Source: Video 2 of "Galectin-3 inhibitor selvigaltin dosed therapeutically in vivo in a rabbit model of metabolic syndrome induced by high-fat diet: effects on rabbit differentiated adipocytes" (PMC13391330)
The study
Male New Zealand White rabbits received a regular diet or a high-fat diet for 12 weeks, with vehicle or the oral galectin-3 inhibitor selvigaltin (0.3, 1.0 or 5.0 mg/kg) from week 9. Preadipocytes isolated from their visceral fat were differentiated into adipocytes in culture and examined.

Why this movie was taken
It appears to be one of the live recordings used to track mitochondria. Green is MitoTracker Green, which labels mitochondria. Single panel, widefield fluorescence, 63x oil objective. The recording lasts 180 s; the 13 frames fit one every 15 s, although the methods also mention 5 s. No clock or scale bar. The animal group is not labelled; file order suggests high-fat diet plus vehicle, but this is unsure. The paper's tracking excluded regions next to the nucleus.

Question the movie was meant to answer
How do the mitochondria look and move over three minutes, and does the MitoTracker signal change during imaging?

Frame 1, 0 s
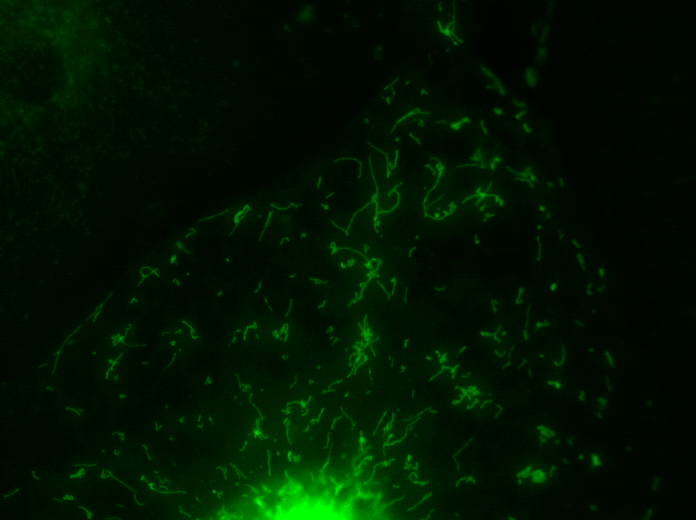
This cell is a rabbit visceral preadipocyte differentiated into an adipocyte in culture, possibly from a high-fat-fed, vehicle-treated animal. Its mitochondria oxidise fuel and support both lipid storage and breakdown. In animal cells generally, kinesin and dynein carry them along microtubules, while fusion (mitofusins, OPA1) and fission (DRP1) set their length. Metabolic overload often shifts that balance toward fragments, and the study asks whether blocking galectin-3 alters such features. The recording tests how far mitochondria move and reshape in three minutes, and whether MitoTracker Green holds steady; the dye mainly reports mitochondrial mass, although its loading can depend partly on membrane potential.

At the start, the cell keeps most of its mitochondria in a dense mass, probably beside the nucleus, too thick and bright to resolve here. Across the thin, spread cytoplasm the population is sparse and mixed: long threads, short rods, dots, small loops and a few tangled clusters, rather than one continuous network. Threads near the mass tend to point outward and others follow the cell margin, as expected if microtubules guide them. Fission and fusion are evidently both possible sources of this mixture, but one frame cannot show their rates. A neighbouring cell carries fainter, hazier label, from weaker loading or lying out of focus.

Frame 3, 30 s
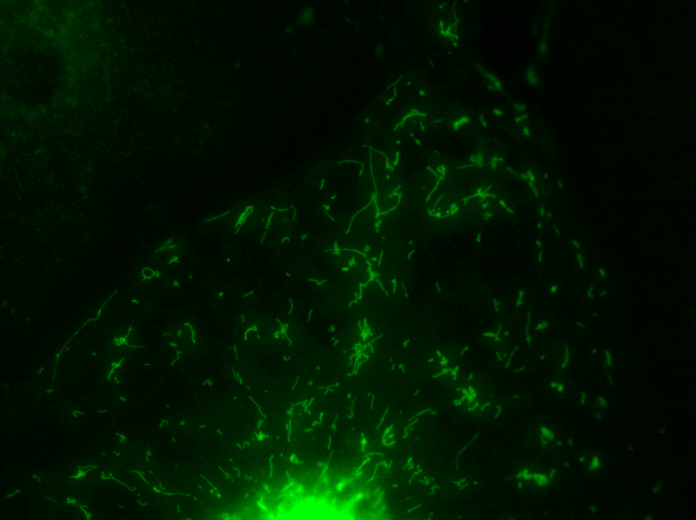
The cell is already separating several long mitochondria while it jostles the rest, with little long-range transport. By 30 s a J-shaped thread in the upper cell divides at its bend, the bent limb of the upright network loses its hooked tip, and a rod comes off the end of a nearby cluster. In the branched cluster, an arching thread and one side branch look joined at first but stand apart, with a small fragment left in the arch's gap. Pieces that stay on their parent's path fit DRP1-driven fission, though touching mitochondria sliding apart or tilting out of focus could do the same. Joining happens too: two threads lying end to end along the cell margin meet by 30 s as one continuous line, through docking or fusion.

The larger mid-cytoplasmic tangles stay in place, probably held by microtubule or ER contacts or by entanglement. Beside the perinuclear mass, rods give way to a compact, curled group, and elsewhere a hooked mitochondrion straightens. Mixed directions fit short motor-driven pulls alternating with pauses. Individual mitochondria keep their MitoTracker Green signal, but diffuse signal in the cytoplasm rises by about a tenth.

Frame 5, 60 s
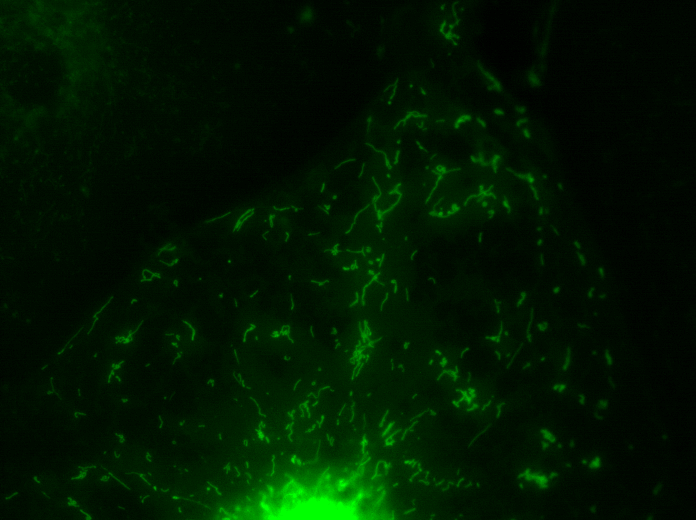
The cell is separating more of its longer mitochondria, and separation now looks more frequent than joining. The join along the margin proves brief: by 45 s it reopens where the two threads had met. The lower thread also divides at a bright node, leaving a short tail piece in line with it, a stronger case for fission. The upright thread higher in the cell parts from its upper arm and drops to about half its length. A hooked thread beside it breaks at its bend by 60 s into a thread and a short rod, while the branched cluster sheds a side branch and its arch lets go of the cluster at its outer end.

Pieces that stay near their parent's path fit DRP1 constriction, often at ER contacts in other cells, better than sliding apart, but tilting could explain some gaps. Metabolic stress might favour division, as might illumination; this cell alone cannot tell.

Transport is brief: a thin thread to the side of the perinuclear mass slips outward along its axis by 45 s, leaving its bent tail behind, then nearly stops. The curled group opens into parallel rods. Mitochondria hold their brightness, while the diffuse MitoTracker Green signal keeps climbing.

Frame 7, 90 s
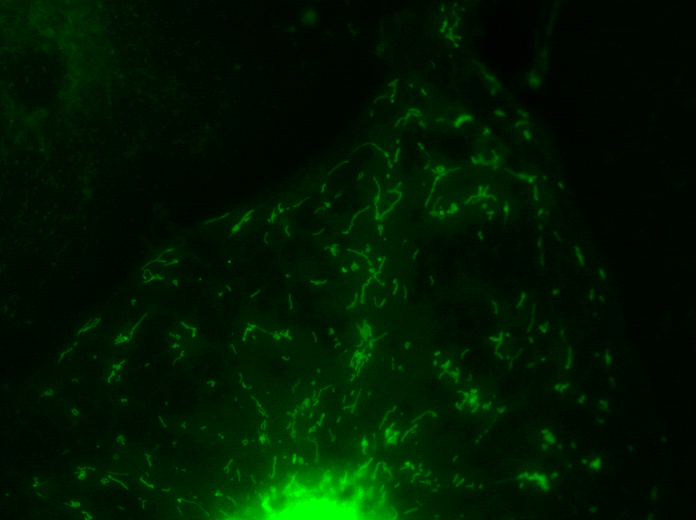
The cell is now extending and linking some mitochondria while others still break, so division no longer dominates so plainly. In the side cytoplasm, a small looped cluster and a hooked mitochondrion, separate at 60 s, are bridged by a thin thread at 75 s that persists at 90 s. In other cells KIF5B pulls such thin tubules along microtubules and they can then fuse with a neighbour (PMC7478960), but a label shared by all mitochondria cannot distinguish fusion from contact. Near the upper margin, another thread bows and reaches its neighbour. The thin thread that moved earlier creeps outward again and meets a rod by 90 s.

The arching thread swings back toward the branched cluster, but a small fragment still lies in the gap, so the link is not clearly restored. Along the cell margin the lower thread breaks into a row of short pieces by 75 s, and the upper one shows parallel strands by 90 s. Beside the perinuclear mass, the rods gather into a compact knot again, showing reversible rearrangement. The larger mid-cytoplasmic tangle stays anchored. Diffuse MitoTracker Green signal still rises slowly, and the mitochondria begin to stand out less against it.

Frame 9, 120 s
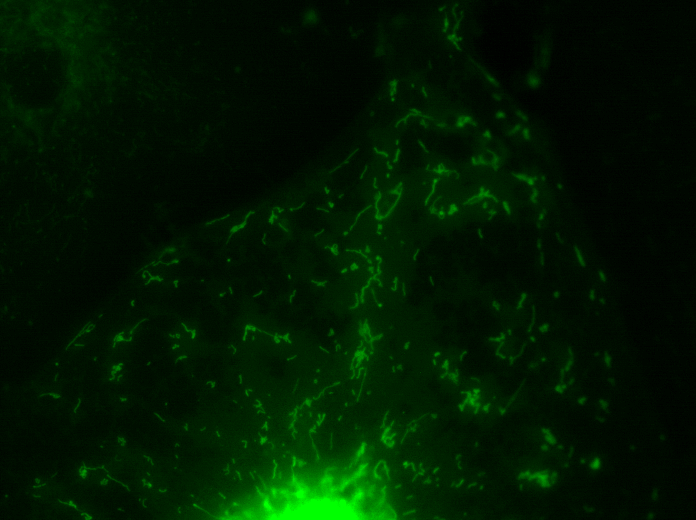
The cell is still moving and relinking its mitochondria, with separations and connections in rough balance. Beside a star-shaped cluster in the lateral cytoplasm, the thin thread that crept outward earlier pauses until 105 s, then slips outward along its axis by about its own length by 120 s. This is the clearest run after a pause so far and fits kinesin-driven transport. Another thread, between the perinuclear mass and the mid-cytoplasmic tangle, straightens and slides up to the tangle.

The bowed mitochondrion near the upper margin breaks at its arch by 105 s. The thread at the edge is now markedly longer, so part of the arch probably went with it: one link exchanged for another. The upright thread, already shortened, sheds its tip as a short piece by 120 s, fitting fission. Meanwhile, short pieces outside the perinuclear mass form a nearly continuous chain, and a looped cluster low in the side cytoplasm gains a thin bridge. The earlier bridge has lasted since 75 s, favouring a stable tether or fusion over passing contact. The mitochondria stand out less in MitoTracker Green, mainly because the diffuse signal, now about a third above its start, keeps rising.

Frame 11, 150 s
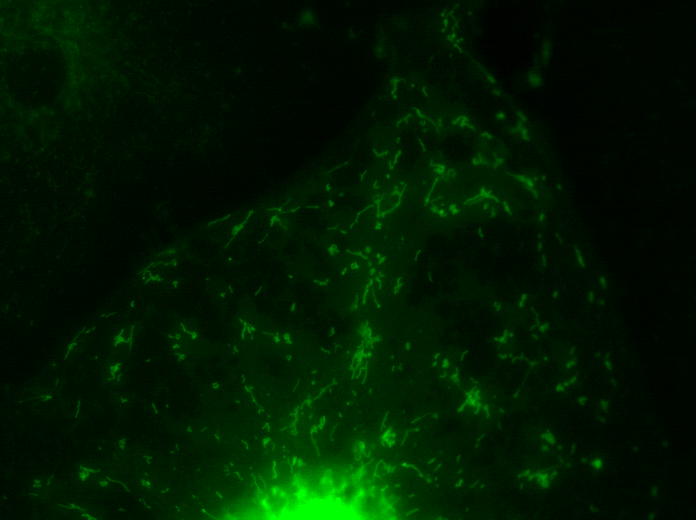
The cell is now taking apart connections it made only a minute ago while forming new ones, so mitochondrial links here look temporary. The bridge present since 75 s detaches by 135 s from the cluster on one side and by 150 s remains as a stub toward its partner, while the released cluster splays open. The lower bridge also opens a gap. This weakens my case at 120 s for stable fusion: a thin tether under tension, or brief fusion followed by fission, fits better; paired joining and splitting is common in HeLa cells and mouse fibroblasts (PMC3359327).

The thin thread that ran outward by 120 s meets a neighbour with its leading end by 135 s; its trailing end then keeps moving up, so it is being drawn in. In the upper cell, a thin arm on a compact mitochondrion curls into a near ring by 150 s, a shape often linked to stress in other cells. The upper part of the branched cluster breaks into short pieces, probably by DRP1 fission. The thread that reached the tangle slides in alongside its strands. Near the perinuclear mass, rods bunch into a clump and others line up as one longer thread. Diffuse MitoTracker Green signal continues to rise.

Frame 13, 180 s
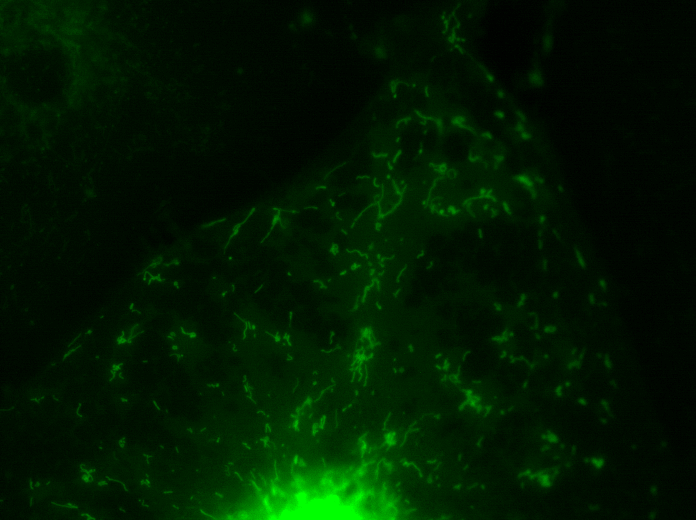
The cell ends the recording still remodelling its mitochondria locally, without collective movement toward the nucleus or the edge. Near the margin, a short rod and the mitochondrion above it become one continuous line by 165 s and stay so, as in end-to-end fusion or close docking. The thread that ran outward stays docked with its neighbour while its free part shortens to about half, as if drawn in or merging, though tilting could contribute. The curled arm in the upper cell closes into a clear ring. Meanwhile, the branched cluster loses the link to one lower limb, leaving a short piece that fits fission, and a compact clump beside it opens into a straight rod and a fragment.

One mitochondrion in the side cytoplasm pushes out a thin arm, probably pulled by kinesin. The stub of the old bridge is still on its cluster at 180 s, so the broken tubule has not fully retracted, while a hooked mitochondrion near the mass loses its tail.

The mid-cytoplasmic tangle never leaves its place, suggesting strong anchoring, though its strands rearrange. MitoTracker Green is not simply bleaching: mitochondria remain about as bright as at the start, but diffuse cytoplasmic signal is now about 40% higher, so they stand out less.

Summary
This adipocyte keeps most of its mitochondria in a dense, probably perinuclear mass and scatters the rest through thin cytoplasm as threads, rods and small clusters. Motors on microtubules, anchoring, fission and fusion probably shape this population together. By 30 s several long threads had separated and two threads at the cell margin had met end to end. By 60 s that join had reopened and more threads had come apart, fitting DRP1-driven fission. From 75 to 90 s thin bridges joined neighbouring mitochondria. One thin thread moved outward in steps, ran about its own length between 105 and 120 s, docked with a neighbour by 135 s, and was then drawn in to half its length. By 150 s the first bridge was broken and the branched cluster was in pieces, while other rods joined end to end by 165 s. Remodelling ran both ways, but the mean length of separate mitochondria fell by about a sixth in the first 60 s and then levelled, so separation led early and a rough balance followed. The mid-cytoplasmic tangle stayed anchored throughout.

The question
Partly answered. The mitochondria are mixed in form, move mostly locally with occasional short runs, and repeatedly separate and connect (30, 60, 90 and 150 s). Gaps of 15 s, a single focal plane and one mitochondrial label leave speeds uncertain and cannot prove fission or fusion. The MitoTracker Green signal does change, but not by simple bleaching: mitochondria stay about as bright as at the start, while diffuse cytoplasmic signal climbs throughout, fastest in the first minute, to about 40% above its start. Their contrast therefore falls by about a fifth from its 30 s peak, with slight blurring in the upper cell. Three other recordings from the study changed by about 6% or less in diffuse signal, so this rise is not general. One cell of uncertain group says nothing about diet or selvigaltin.

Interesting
1. The diffuse rise is stronger and longer in this cell than in its neighbour, which brightens mainly in the first 15 s. Total signal across the thin cytoplasm grows by about a third, so its own mitochondria cannot be the only source. The saturated mass may release dye as it depolarises, dye may brighten under light, or the cell may thicken or shift focus. Sure of the rise, unsure of the cause. Test with TMRM, focal stacks, shorter exposures and reduced light.

2. Many small rounded areas of cytoplasm exclude this diffuse signal; they are faint at the start and stand out as it rises, most clearly at 150–180 s. They could be lipid droplets, with nearby mitochondria serving fat storage or oxidation. Moderate confidence that they are real exclusions, low to moderate that they are droplets. Test with a lipid dye, and with perilipin-5 knockdown to disturb contacts.

3. The mid-cytoplasmic tangle holds its position while neighbours move, and one thread slides in beside it (120–150 s). It could be a docking site held by ER or cytoskeleton. Sure of its persistence, unsure of its function. Test with ER and microtubule labels, nocodazole, and photoactivatable matrix GFP to see whether its strands share contents.

